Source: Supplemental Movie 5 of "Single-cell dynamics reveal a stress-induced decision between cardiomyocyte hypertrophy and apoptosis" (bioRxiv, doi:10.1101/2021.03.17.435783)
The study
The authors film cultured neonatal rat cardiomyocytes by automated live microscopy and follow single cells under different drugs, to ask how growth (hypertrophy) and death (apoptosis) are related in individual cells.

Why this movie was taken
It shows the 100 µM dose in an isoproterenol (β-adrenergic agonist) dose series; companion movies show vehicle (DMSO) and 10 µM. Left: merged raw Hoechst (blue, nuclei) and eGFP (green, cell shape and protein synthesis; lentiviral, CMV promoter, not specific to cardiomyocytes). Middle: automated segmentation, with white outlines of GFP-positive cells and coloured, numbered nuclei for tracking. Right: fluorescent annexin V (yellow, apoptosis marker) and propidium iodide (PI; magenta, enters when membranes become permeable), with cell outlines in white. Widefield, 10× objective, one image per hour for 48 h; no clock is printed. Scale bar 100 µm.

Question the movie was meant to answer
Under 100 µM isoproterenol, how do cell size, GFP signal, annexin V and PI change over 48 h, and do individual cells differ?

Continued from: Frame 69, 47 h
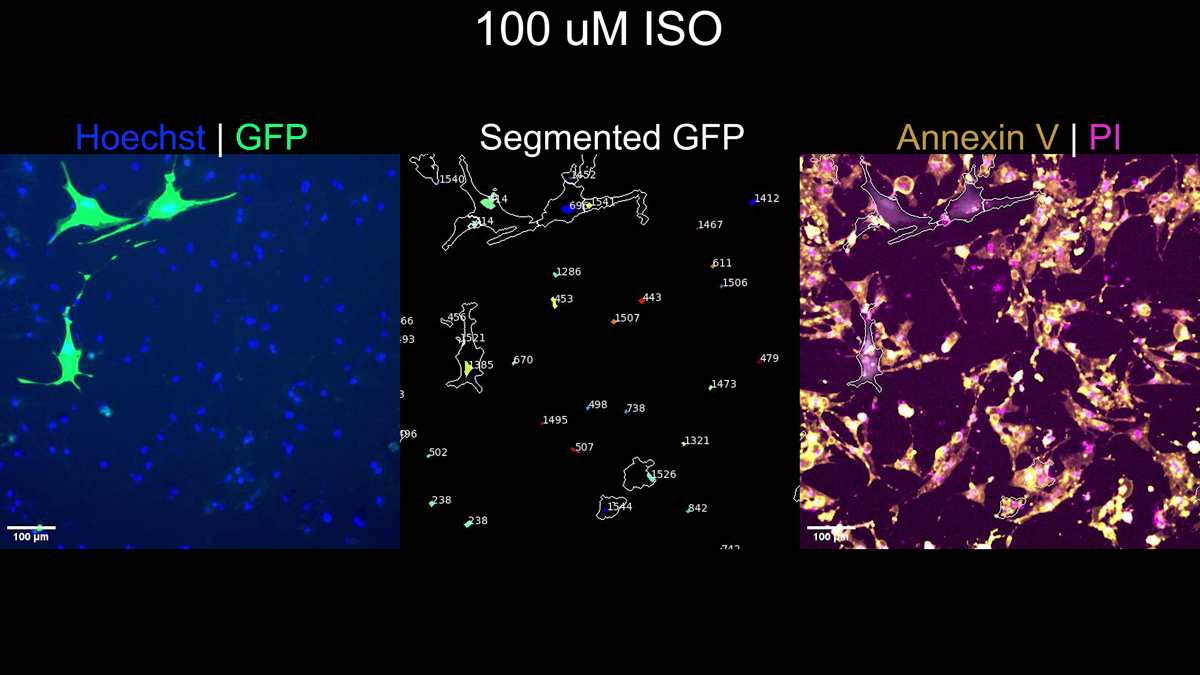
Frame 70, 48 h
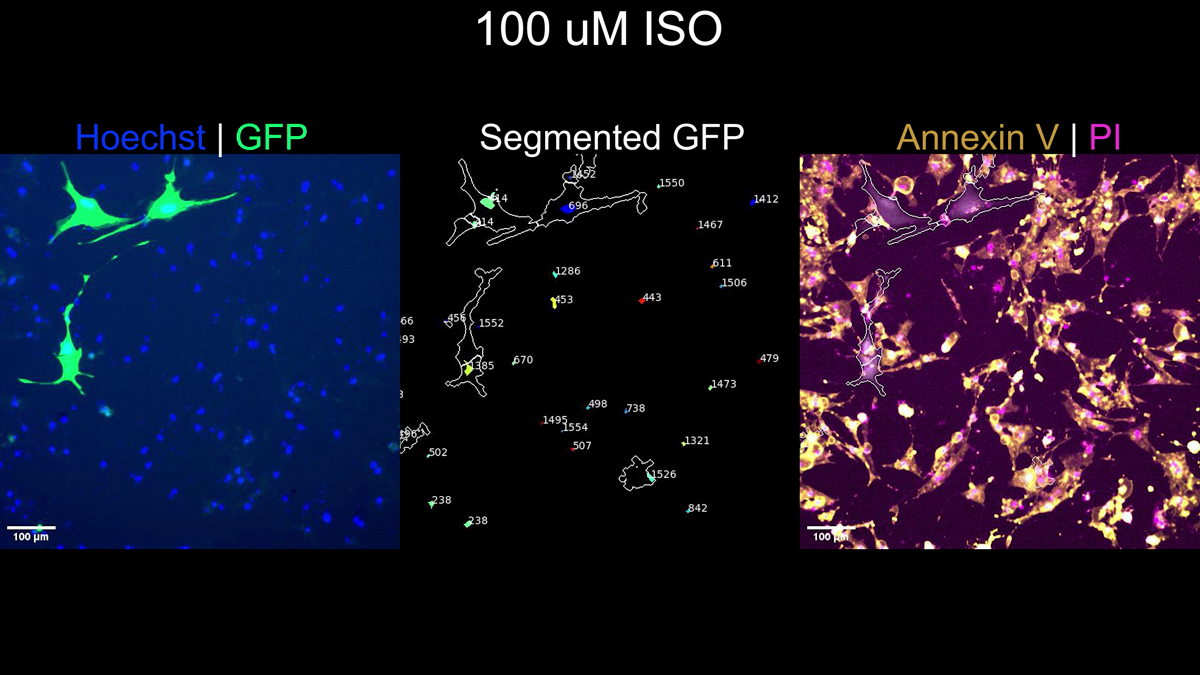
The culture has reached an end state: death is nearly complete, and the same three GFP-bright cells still hold their GFP, so their membranes are probably intact. The upper pair keeps its shape and large nuclei. The upper-left crawler keeps its body and side process, and its newest lower process is slightly longer, so it still remodels. Its upper process stays thin; the longer outline there is more likely a segmentation change than an hour's growth. Bright annexin V/PI spots over that cell could be early injury or overlying debris, so its fate is open. Elsewhere, annexin V-positive bodies remain attached and uncleared. Their nuclei have shrunk, typically to about two thirds of the area they had at 20 h, as expected if chromatin condensed. Outlines that appear or vanish near the lower and left edges are faint signal crossing the threshold.

Over 48 h, GFP rose early in some cells, then was lost from most as PI and annexin V spread, without clear lasting enlargement. In the companion vehicle field, annexin V spreads far less, and the 10 µM field lies between, which supports a dose effect, though each is one field at a different density. Whether myocyte identity explains who survives needs a lineage marker.

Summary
Isoproterenol activates β-adrenergic receptors, raising cAMP, PKA activity and calcium cycling. In other work this can drive myocyte growth, or death through CaMKII and mitochondrial pathways (PMC5927447). Here, most GFP-positive cells were attached and spread at 0 h, though a few cells were already annexin V-positive. By 8 h GFP-bright cells had brightened and were crawling, and one contracted and respread. Scattered deaths came first: one cell broke up at about 3 h, another became annexin V-positive at about 12 h, and several more followed from 15 to 22 h. These mostly showed shrinkage, fragmentation or annexin V before GFP was lost. From 27 to 33 h death spread through most of the culture, now often with PI preceding strong annexin V and GFP being lost, as expected when membranes rupture and cytosol leaks. By 40 h few GFP-positive cells remained, and two more failed at 42 to 47 h. At 48 h three GFP-bright cells persisted among attached, annexin V-positive bodies; two were nearly motionless and one still extended a process.

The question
The movie answers this partly. Annexin V and PI rise clearly, modestly before 22 h and steeply from 27 to 33 h (compare 8, 29 and 40 h). GFP rises early mainly in cells that were already bright and motile; stationary cells stay flat, then most lose it. Size shows no clear lasting enlargement: outlined areas do not grow before the wave, the upper survivors do not enlarge afterwards, and outlines vanish as GFP leaks. Individual cells clearly differ, dying anywhere from about 3 to 47 h or keeping GFP to 48 h, though one survivor has overlapping annexin V/PI signal. The companion fields support a dose effect: from 1 to 48 h, annexin V-positive area goes from about 2 to 3% with DMSO, 1 to 8% at 10 µM and 2 to 14% here. Each is one field with its own density and possibly its own display scaling. Bright GFP also roughly doubles in DMSO, so it is not evidence of isoproterenol-driven growth. Myocyte identity is unmarked.

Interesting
First, the order of death changes. Early deaths look apoptotic, while in the wave PI leads annexin V far more often than the reverse; the companion staurosporine field shows no such bias. This could be regulated necrosis or rapid secondary necrosis. In other work, isoproterenol causes LDH leakage from neonatal rat cardiomyocytes and necroptosis in mouse heart (PMC10915131). I am fairly sure of the order, unsure of the mechanism. Imaging every few minutes with a caspase-3/7 reporter, plus caspase, RIPK1 or permeability-transition inhibitors, would separate them.

Second, neighbouring cells fail together after a delay of more than a day. Sites within about 100 µm gain PI closer in time than chance, and more distant ones do not. That favours coupling, damage passed between neighbours or shared local conditions over toxicity spread evenly through the medium, though uniform toxicity could still start it. Oxidative stress is plausible: in H9C2 cells 100 µM isoproterenol reduced survival at 48 h, and an antioxidant rescued cells at higher doses (PMC8877017). Isoproterenol can also oxidise in solution, so propranolol, antioxidants and medium transfer would test receptor dependence.

Third, the last GFP-positive cells were crawlers, and similar bright crawlers persist in DMSO. They may be resistant fibroblasts, but another crawler died at 42 to 44 h. Confidence is low with three cells; troponin and vimentin staining, mitochondrial potential and drug washout would help.

